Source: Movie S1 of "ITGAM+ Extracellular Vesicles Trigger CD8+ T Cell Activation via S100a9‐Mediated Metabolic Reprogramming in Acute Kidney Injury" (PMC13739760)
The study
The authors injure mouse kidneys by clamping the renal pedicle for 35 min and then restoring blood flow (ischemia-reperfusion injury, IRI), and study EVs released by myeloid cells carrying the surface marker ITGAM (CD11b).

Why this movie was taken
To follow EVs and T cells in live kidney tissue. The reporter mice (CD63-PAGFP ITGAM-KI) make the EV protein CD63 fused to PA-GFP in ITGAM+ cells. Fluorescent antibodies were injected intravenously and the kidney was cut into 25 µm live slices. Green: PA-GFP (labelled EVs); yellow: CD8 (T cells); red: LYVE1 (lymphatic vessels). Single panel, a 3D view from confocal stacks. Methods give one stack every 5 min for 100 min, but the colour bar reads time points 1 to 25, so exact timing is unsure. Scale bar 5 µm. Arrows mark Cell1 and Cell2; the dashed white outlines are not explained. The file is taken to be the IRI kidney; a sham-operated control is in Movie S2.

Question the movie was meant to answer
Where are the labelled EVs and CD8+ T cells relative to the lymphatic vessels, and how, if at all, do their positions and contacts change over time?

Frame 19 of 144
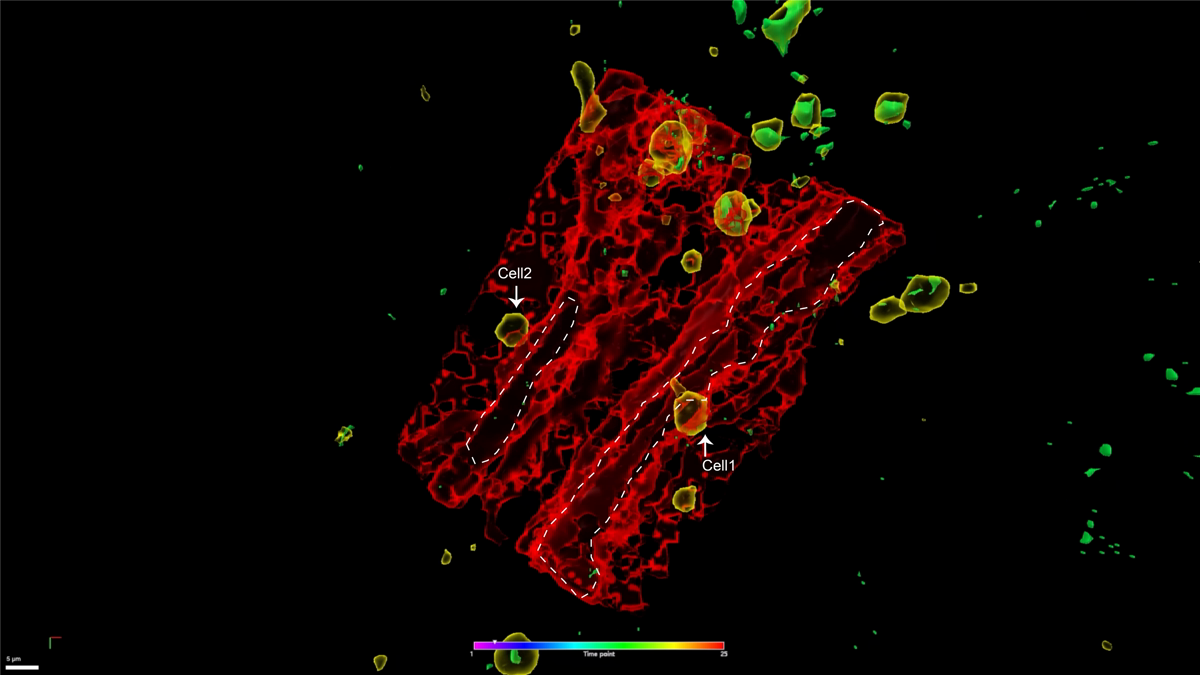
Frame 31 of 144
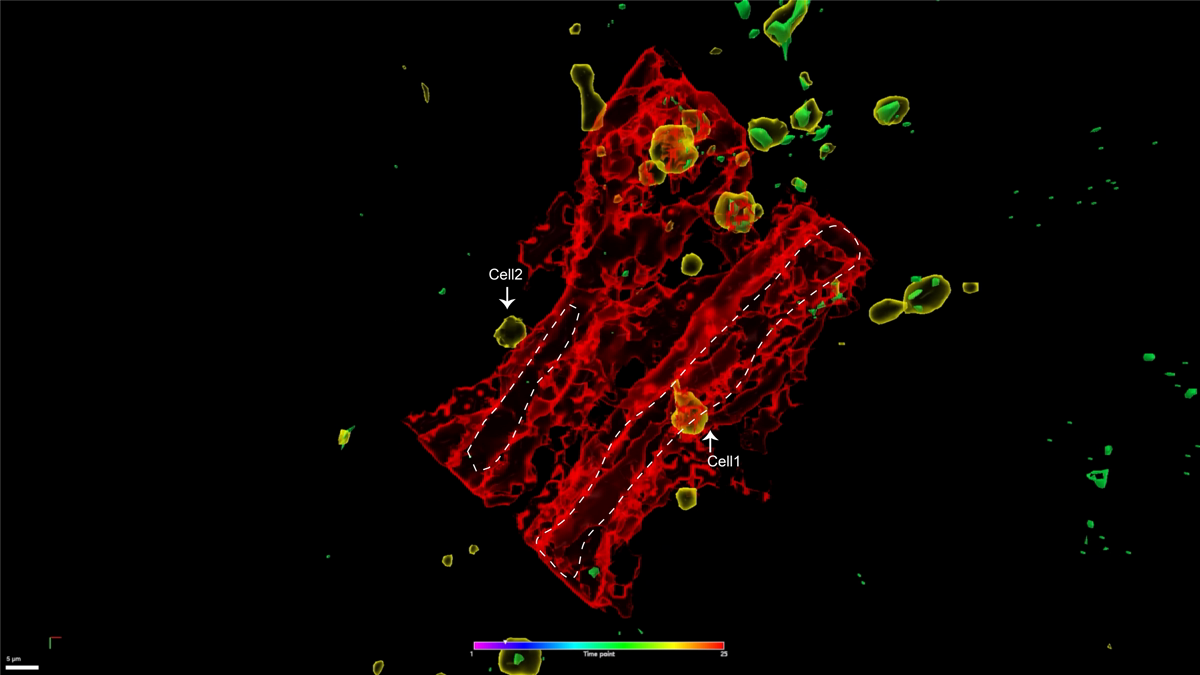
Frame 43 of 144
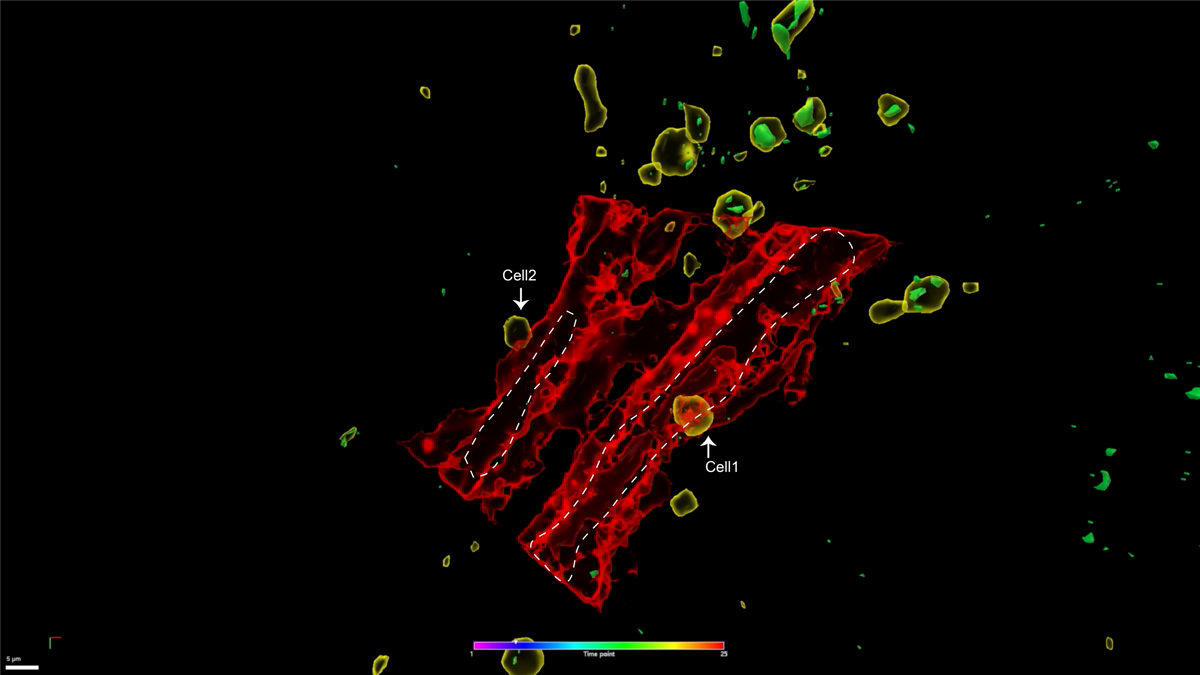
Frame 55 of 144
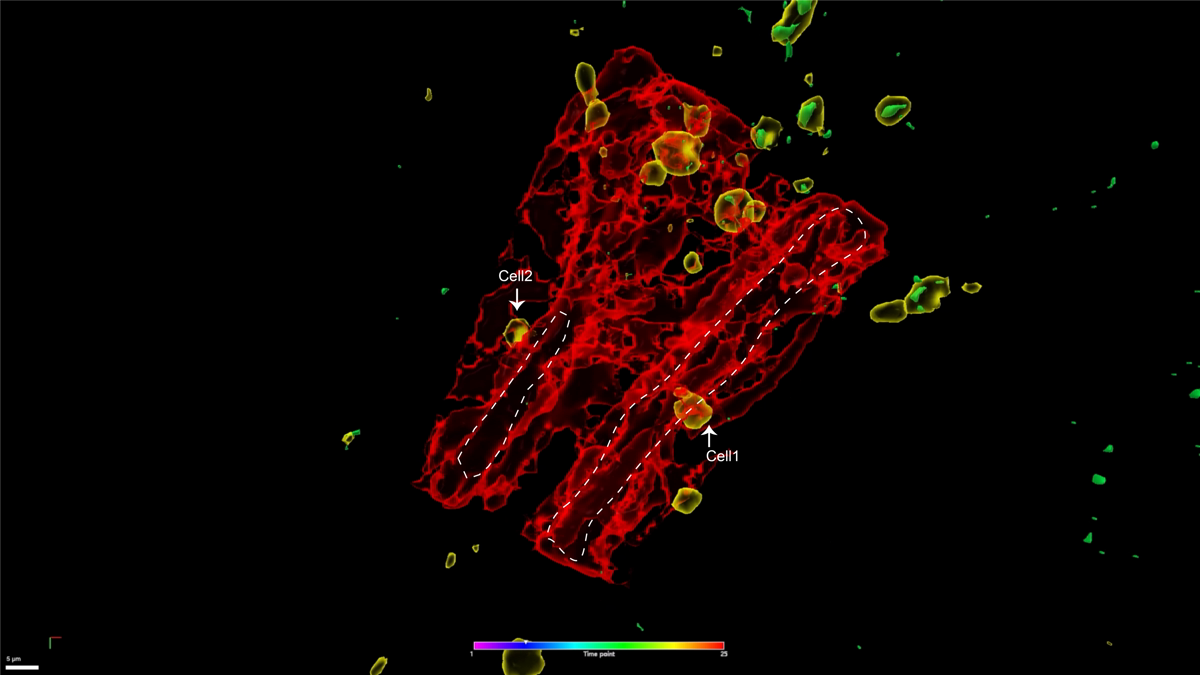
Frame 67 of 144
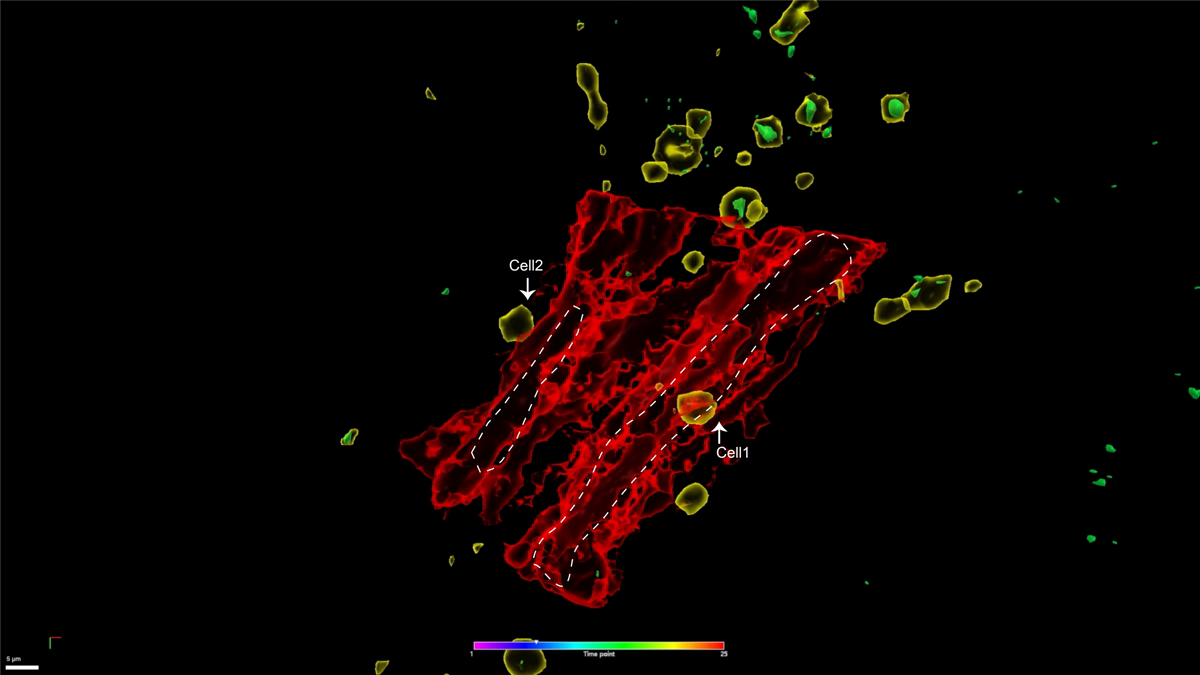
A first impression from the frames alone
Cell1 extends, retracts, re-extends and then crosses the channel from the same wall site. Seen: Cell1 sends a process of about 3 µm across the outlined channel (frames 19-31), withdraws it (43), puts out a small bud near the same place (55), rests as a rounded cell (67-115), then elongates to about 10 µm and moves 4-5 µm nearly straight across (127). Known: leukocytes often test endothelium with protrusions before crossing, and dendritic cells use preferred sites in lymphatic endothelium. Inference: entry may be a slow, multi-attempt decision at one permissive site, with a rest of roughly half an hour if stacks are 5 min apart. The crossing path is perpendicular to the vessel, so after true entry one would next expect a turn along the lumen. The displayed series stops at time point 12, before that could be seen. Crawling over or under the vessel is still possible.

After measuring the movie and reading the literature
T cell crosses lymphatic outline; repeated probing unproven
In one movie of an injured mouse kidney, one killer T cell puts out a short process, stays for many time points inside the drawn outline of a lymphatic vessel, and then stretches past its far edge, but nothing shows that it tested one entry point several times or was ever inside the vessel.

The decisive tests, side views of the original stacks, a junction label, the later time points and more cells, are not available. What follows rests on one cell in one movie.

A T cell leaving tissue through a lymphatic must pass the endothelial wall. The first reader proposed that Cell1 tries one spot repeatedly, rests, then crosses.

The shapes are largely real. The file holds 12 images. Cell1 has a process of about 2.3 µm at time points 3-4, none at 5, a bud at 6, a rounded body at 7-11 and a 10.1 µm form at 12, when its body moves 4.3 µm across the vessel. Reference objects move 1-5 px in that step against about 30 px for Cell1, so drift is not the cause.

The story is not supported. The body entered the drawn outline between time points 1 and 4, and its centre lies on the channel side of the near line in 7 of 8 images from 4 to 11. Process and rest therefore do not precede entry into the outline. At time point 12 the tip is 4.7 µm, and the body edge about 3 µm, beyond the far line, which fits passing over, under or out of the limb as well as entry. The 'same site' is the same only within 2-3 µm, for a parked cell 6 µm wide. The dashed lines are drawn by the authors and redrawn each time, which limits both readings.

I also tested my own alternative, that the process persisted unseen. A CD8 speck lies ahead of the body in 4 of 5 images at time points 7-11, where the tip later appears. But no neck was found in 0 of 4 images, by a measure that clearly detects the visible process, and 45 of 88 images of other CD8 bodies have a speck as near. The speck may be unrelated. I keep this idea at 0.1.

The sham movie has one round T cell already in a vessel; Movie S3 has no lymphatic. The event repeats in 0 of 1 testable movies.

The source paper already claims that CD8+ T cells in this movie enter the lumen or leave the vessel; a word search found nothing on probing. Figure 5 was not available to view. Squeezing entry and long pauses are known in skin lymphatics, and leukocytes palpating endothelium is established. 

I commit to ordinary slow protrusive migration with unresolved depth, 0.8, and multi-attempt probing at a permissive site, 0.10. What remains new is small: a shape sequence of one cell, and a tip that ends past the far outline.

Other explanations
The first is an alternative to the best explanation; 2 and 3 are geometries it leaves open.

1. Multi-attempt probing at one permissive site, then entry: 0.10. For: sequence above. Against: body inside the outline in 7 of 8 images at tp4-11; tip ends outside the far line; one cell; no junction label.

2. Over or under the limb, never in the lumen: 0.4. For: straight perpendicular path, body edge about 3 µm and tip 4.7 µm past the far line, no turn along the vessel. Against: red covers 67-83% of the cell interior at tp4-11 (30% at tp2), so vessel surface overlaps it; this gives no depth order because surfaces are translucent, and tp1 already reads 71% with the body outside the near line.

3. In the lumen at tp4-11, then leaving by the far wall: 0.25. For: eight images inside the outline, then far-side tip. Against: no depth.

4. The tp12 tip is an unrelated CD8+ fragment touching the cell: 0.4 for the tip alone. For: a separate speck sat there in 4 of 5 images, no neck in 0 of 4, specks near 45 of 88 other bodies. Against: does not explain the 4.3 µm body movement.

5. A thin process of Cell1 persisted below the rendering threshold, so 'retraction' is partly a display effect: 0.1. For: speck advances about 3 µm in line with the later tip. Against: neck test negative, missing at tp9, specks common. A surface rendering cannot show sub-threshold signal, so it is not excluded.

6. Drift: rejected for the tp12 step (references 1-5 px against about 30 px).

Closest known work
Nearest opened: PMC13739760 (source). Same movie and cell class; claims entry into and exit from the lumen. What is left as new is only the shape sequence of 1 cell, and that Cell1's tip ends past the far outline.

PMC8161367 (review, passages opened): leukocytes squeeze through the basement membrane and flaps between lymphatic endothelial cells, then crawl in the lumen (DCs, T cells, skin). Same kind of event; other tissue, entry established.

PMC6440485 (passages opened): T cells enter, patrol, arrest and cluster in ear-skin lymphatic capillaries. Same: long pauses. Differs: CD4+ cells cited for entry, intravital, skin.

PMC11294460 (passages opened): DCs prefer multicellular junctions of lymphatic endothelium; its introduction cites leukocyte protrusions that 'palpate' endothelium. Same idea as the first reader's; other cell type, with junction evidence.

PMC4919545 (passages opened): T cell transmigration over lymphatic endothelium in vitro; its protrusions are endothelial.

Not opened, abstract only: PMC8437435 (neutrophil hotspots), PMC13041691 (macrophages, LYVE1, kidney). Eight searches found no report of repeated probing by CD8+ T cells at a kidney lymphatic.

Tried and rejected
- First colour threshold mixed Cell1 with red walls; replaced.
- First tp12 measurement took the neighbouring cell; corrected.
- My earlier estimate that a speck ahead of the cell had about a 1% chance per image was wrong because it assumed uniform specks: 45 of 88 other CD8 body images have one within 1-6.5 µm in any direction. Withdrawn.
- Neck between body and speck: gap signal 0.5-1.0 grey levels against 0.0-1.0 on rotated control lines; the same measure gives 78 and 86 on the visible process at tp3-4. Negative in the render.
- Red overlay as depth cue: measured, not used.
- Sham movie as control: cell already in vessel, scale unknown, red fades 71.8 to 22.5; weak test.

